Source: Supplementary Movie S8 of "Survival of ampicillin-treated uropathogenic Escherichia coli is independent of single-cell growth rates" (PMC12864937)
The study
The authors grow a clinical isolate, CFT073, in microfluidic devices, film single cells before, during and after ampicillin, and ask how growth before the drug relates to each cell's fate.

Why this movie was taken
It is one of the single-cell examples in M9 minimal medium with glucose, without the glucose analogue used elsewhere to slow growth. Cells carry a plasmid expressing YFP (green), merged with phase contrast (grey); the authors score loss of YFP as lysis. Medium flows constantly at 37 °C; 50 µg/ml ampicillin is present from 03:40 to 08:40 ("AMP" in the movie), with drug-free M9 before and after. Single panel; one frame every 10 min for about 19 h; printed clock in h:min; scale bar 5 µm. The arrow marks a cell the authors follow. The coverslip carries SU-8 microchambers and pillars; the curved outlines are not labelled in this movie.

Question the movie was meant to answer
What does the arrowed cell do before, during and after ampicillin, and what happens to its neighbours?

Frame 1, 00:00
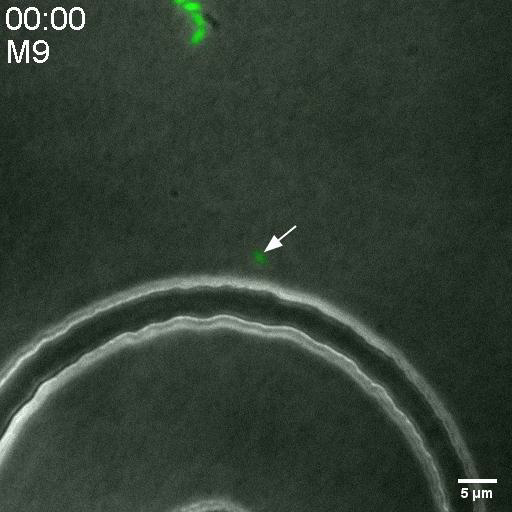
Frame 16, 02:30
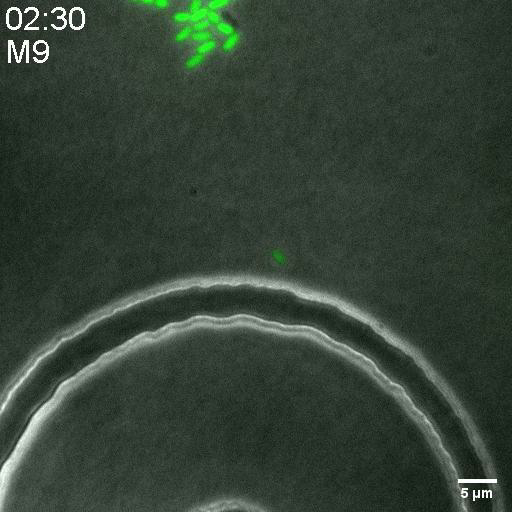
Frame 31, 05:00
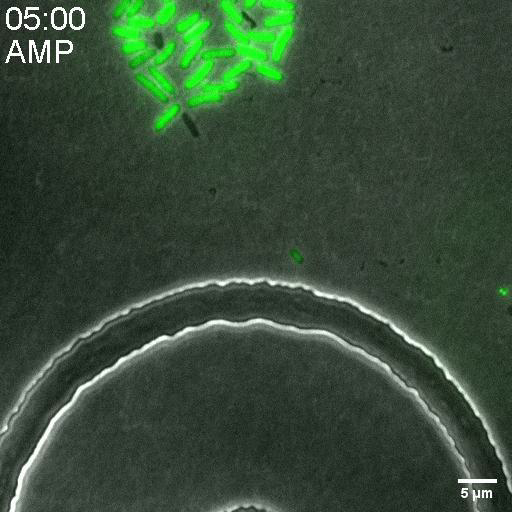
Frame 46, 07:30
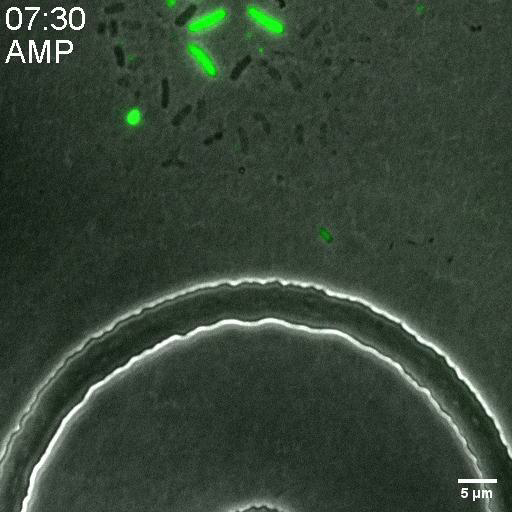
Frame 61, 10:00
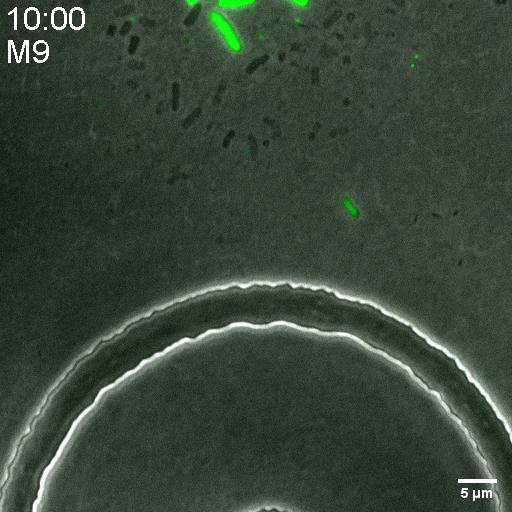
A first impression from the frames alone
Growth resumes 20–30 min after drug removal following about nine hours of arrest. The frames show no elongation or division for about 9 h in the same glucose medium that lets neighbours double every 70 min. The cell then lengthens steadily from 09:00–09:10 and divides by 10:50. A random long lag could end here by chance, with earlier wakers elsewhere killed and so never seen as survivors. Alternatively the cell was already metabolically ready and ampicillin held it back, or the switch itself woke it. The cell goes almost directly to normal growth: the next division follows in about 60 min. That looks like release from arrest rather than slow damage repair. One cell cannot separate these possibilities.

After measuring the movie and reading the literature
A dormant bacterium wakes after ampicillin stops
One bacterium that had not grown for about nine hours began to grow within about half an hour of the antibiotic being washed out, but two others filmed by the authors did not keep that timing, and the authors report that most dormant survivors wake while the drug is still present.

What cannot be tested comes first: one cell cannot show why it woke. No no-drug control, no second drug duration and no set of dormant M9 cells is available in these movies, and the authors' plot of waking times (Fig. S8) could be read only as a legend.

What is seen is sound for this one cell. From the first frame to the end of ampicillin it is a short, dim rod of unchanging length: 13.3±0.6 px before drug, 13.7±0.8 px during it, with growth over 510 minutes indistinguishable from zero. The same ruler then sees it more than double between 550 and 650 minutes. Fits put the start of elongation at 543-549 minutes, roughly 15-45 minutes after the medium change. Its shift across the field in drug is passive, shared with debris. It founds a colony doubling about every 66-69 minutes, close to the paper's M9 median rate. The first cycle looks somewhat slower, 75-95 minutes depending on the measure, so "directly to normal growth" is approximate.

The timing is not shared by the paper's other two filmed dormant survivors: 1 of 3 started growing within 45 minutes after washout. In S9 the cell was already lengthening in drug; in S3 elongation began about 190-200 minutes after washout. Both grew in other media, so they are imperfect controls.

The source paper has the larger count. About 69% of non-growing survivors began growth during ampicillin and about 31% in recovery; about 89% of non-growing cells that lysed had also begun growth in drug. The text says timing of awakening did not affect fate. This cell therefore falls in the minority class. Ampicillin does not generally hold dormant cells back, and killing of early wakers cannot be the whole story. Coincidence is my leading reading at 65%, with release by removal at 25%; waking could still bunch just after washout in data I could not see.

Similar cases are in print: a non-growing persister that restarted after ampicillin removal (PMC12074638), and a review describing immediate and delayed regrowth (PMC12787295).

A side hint, YFP rising before elongation, is clear in S3, marginal in S8 and absent in S9. It is too weak to claim.

Verdict: a real observation, already in the source, whose apparent link to drug removal is untested and not supported by the other movies.

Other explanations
(a) Removal, the medium change or its mechanical jolt released this cell: about 25%. For: timing in 1 of 1 M9 survivor measured; weak late-drug YFP drift would suit a cell already active. Against: S9 woke in drug, S3 about 3 h late, S8b legend; a similar field jump at drug-on (frame 23) woke nothing. Not separable here. (b) Survivor filter, all earlier wakers killed: about 5% as sole cause. For: S8a legend, about 89% of non-growing cells that lyse woke in drug. Against: S8b, about 69% of survivors woke in drug too. (c) Elongation before 08:40: under 5%; length is flat to 520 min, though small growth of a few %/h over the last 2 h is within error. (d) Neighbour lysis fed or freed it: under 5%; lysis seen mainly 05:00-06:30, over 2 h earlier, not tested further. (e) Focus or display artefact: under 1%; a colony forms.

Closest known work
Nearest: PMC12864937, the source (opened): same movie, plus population waking fractions. Nothing is left as new except this one cell's measured lag. PMC12074638 (opened, passages): an E. coli MF1 non-growing persister did not grow before or during ampicillin and restarted after removal; same pattern, but LB and another strain. PMC12787295 (review, opened, passages): some persisters resume almost immediately after removal, others after hours, then grow normally; same kind. PMC10090945 (opened, passages): single-cell resuscitation after ampicillin; different history. PMC3918108 (abstract opening in search only): gene expression in lag phase, a lead, not read.

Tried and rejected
Slow growth before washout: none in length; YFP drift in one of four windows. Active movement of the cell: rejected, debris moves too. Mechanical trigger: a jump at drug-on woke nothing, but one event is a weak test. Washout-locked waking in S3 and S9: 0 of 2. First S3 tracking lost the cell by about frame 91 and was redone from frame 97, so S3 early lengths are not comparable with later ones. S9 lengths before frame 78 are unusable because neighbours touch the cell, and the S9 cell was located by eye, so its onset time is not measured, only that it lengthens in drug.

